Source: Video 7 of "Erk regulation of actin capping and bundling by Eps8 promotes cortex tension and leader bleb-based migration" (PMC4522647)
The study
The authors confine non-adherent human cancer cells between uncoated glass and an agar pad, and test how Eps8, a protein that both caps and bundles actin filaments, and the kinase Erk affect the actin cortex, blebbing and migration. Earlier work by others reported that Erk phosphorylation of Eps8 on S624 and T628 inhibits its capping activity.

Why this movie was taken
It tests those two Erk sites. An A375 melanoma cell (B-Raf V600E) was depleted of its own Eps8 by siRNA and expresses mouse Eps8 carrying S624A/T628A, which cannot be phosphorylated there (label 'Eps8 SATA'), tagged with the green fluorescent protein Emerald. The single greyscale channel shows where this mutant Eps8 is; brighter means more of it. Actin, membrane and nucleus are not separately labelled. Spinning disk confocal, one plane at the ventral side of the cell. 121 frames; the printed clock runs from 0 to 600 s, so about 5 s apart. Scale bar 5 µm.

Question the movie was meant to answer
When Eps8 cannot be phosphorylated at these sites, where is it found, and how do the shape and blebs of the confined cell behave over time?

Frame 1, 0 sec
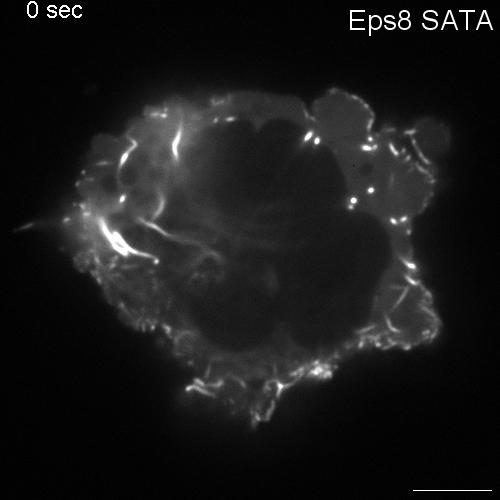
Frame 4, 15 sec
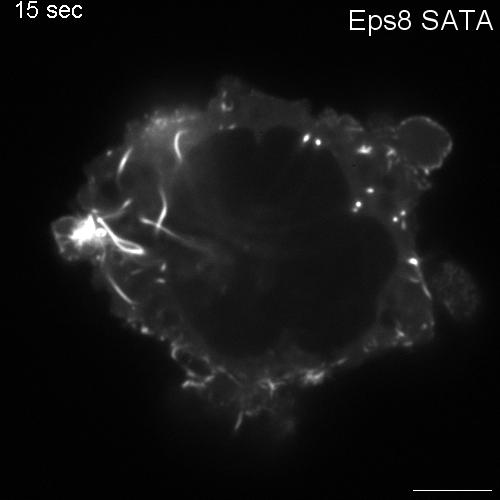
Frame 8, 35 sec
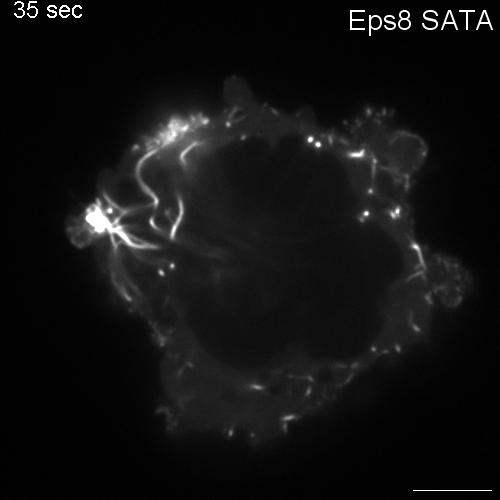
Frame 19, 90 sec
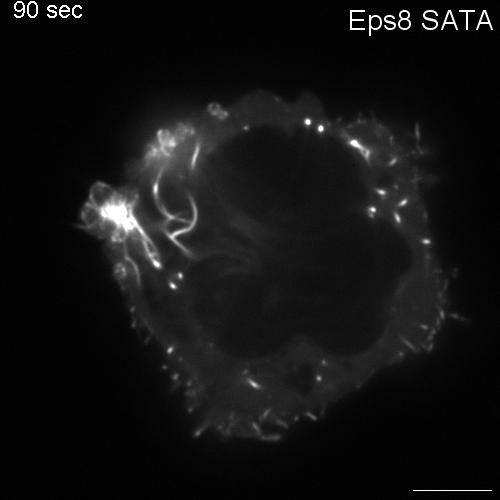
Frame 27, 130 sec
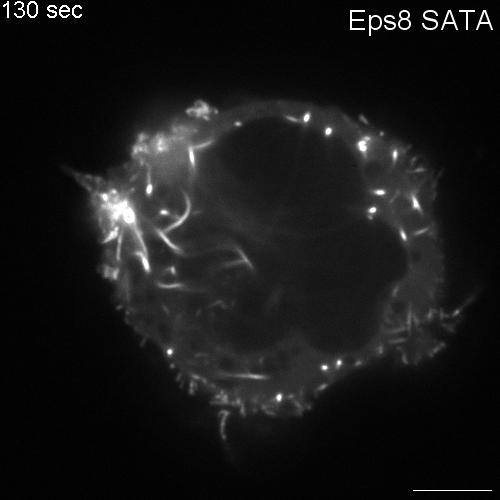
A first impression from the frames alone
A small Eps8 focus stays beside the nuclear notch all movie and becomes a star-shaped hub. Seen: one or two bright spots occupy nearly the same place, within roughly 1-1.5 µm by eye, from the first frames to the last, while blebs, rods and cables around them turn over. Short arms appear at or next to the spots (about 150-320 s), the right-flank arc passes beside them, and by 580-600 s they form a compact star. The notes describe the neighbouring arc but not this fixed point. Established: centrosomes often lie near nuclear indentations and can organise actin in some cells. Inference: it could be a nucleus-linked or centrosome-linked actin hub, or an anchor that lets the arc reassemble in the same place after breaking.

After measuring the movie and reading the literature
Lasting Eps8 dot is probably a cable end
In one cell, a bright dot of mutant Eps8 stays beside a notch in the nucleus for over nine minutes, but three other dots last nearly as long and are about as still, and near the end it appears to lengthen into a short rod among neighbouring rods, so it is more likely one of this mutant's known actin cables seen end-on than a special hub.

What cannot be settled comes first. This is one cell, one optical plane and one label, so whether the dot is a cable seen end-on, and what holds it, is untested.

In this melanoma cell, Eps8 that Erk cannot phosphorylate sits in rods, cables and dots around the nucleus. The first reader picked a dot beside an indentation between nuclear lobes and suggested a nucleus- or centrosome-linked hub that becomes a star.

The persistence is real. The dot is detected in 114 of 114 frames to 565 s, the longest of 1,827 tracks. It stays about 0.7 µm from the notch and scatters less relative to the notch than to the image. It is not a succession of spots or a camera artefact.

The uniqueness is not. Three other compact dots beside the nucleus last 97-106 frames; relative to common motion they move 0.40-0.60 µm in 50 s, against 0.45 µm for the focus. A fourth long track proved to be a cable. The focus is the longest-lived and slightly the stillest in the image, but not of another kind by these measures.

Nor does it grow the star. Arms seen at 150-320 s belong to a separate cluster about 1.5-2 µm away, itself once a dot. The focus stays compact until frame 113. Then three objects line up, and by eye it lengthens and becomes the inner arm of a zigzag whose vertex lies where the outer spot was.

My reading, about 70% likely, is an actin cable or rod seen nearly end-on and confined in the pocket between lobes. Two of three comparable dots also have a rod phase, as do 12 of 46 long tracks that are also round at another time; an earlier, looser count was 20 of 46. The paper shows actin-positive dots, rods and a star with this mutant and describes dense bundles lacking myosin. Older work found Eps8 cables and, with Abi1, star-like actin.

Several measurements do not help this reading. The focus never passes the strict rod test while tracked, and one of three comparison dots stays round. No cable leading inward from the focus was detected above chance, though the test misses faint lines of about 1-3 grey levels. An aggregate, an envelope anchor or a centrosome therefore stay possible.

The four control movies show no comparable rod or star system by eye. What is left as new is only the time course of one dot; the structure class is already in the source paper.

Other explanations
1) Nuclear-envelope-linked (LINC-type) anchor of a cable end, about 12%. For: scatter relative to the notch is about a quarter (x) to a half (y) of that in the image. Against: 3 other nucleus-hugging dots behave similarly; trapping suffices. No marker. 2) Centrosome or centrosome-linked hub, about 7%. For: longest-lasting dot, beside a concavity, faint companion about 0.5 µm away in frames 1-36 (by eye). Against: apparent elongation at the end, no arms from it for 9 minutes, three comparable dots. No marker. 3) Static aggregate or vesicle, about 8%. For: compact through 113 frames, and 1 of 3 comparison dots never becomes a rod. Against: apparent elongation at 114-117. 4) Anchor from which the right-flank arc re-forms, about 3%: the arc runs beside it and joins the other cluster; ablation not possible here. 5) Camera artefact: excluded, it moves with the cell (range 1.58 x 2.28 µm).

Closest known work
PMC4522647 (source; opened) is nearest: same mutant, actin-positive dots, rods and star junctions; what is left is only the time course of one dot beside a notch. PMC1274305 (opened, passages): Eps8 induces snake-like cytoplasmic cables, Eps8+Abi1 ventral cables in B16F1 melanoma cells and star-like actin with a central focus or short bundle in Xenopus; fixed cells, no nuclear notch or dot lifetime. PMC4377574 (opened, passages): melanoma invadopodial actin bundles touch and indent the nucleus by 400-500 nm; adhesive invadopodia, shallower dents. PMC6893363 (not opened): centrosomal F-actin asters in neurons. PMC5316839 (not opened): actin stars in HeLa cortex. A search for Eps8 at the centrosome gave no paper whose title or opening reports it.

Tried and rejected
Identity-swap check by greedy tracking: no gap to frame 114. Loose dot-to-rod count, 20 of 46: replaced by the strict isolated count, 12 of 46. 'Four other dots' corrected to three dots and one cable after viewing each. Inward-ridge test: no better than chance at the focus; control shows it is blind below about 3-5 grey levels. Intensity tilt test: rejected, peak saturates. Notch frame: found in only 78 frames, and the mask edge lies close to the spot, so the spot may influence it.

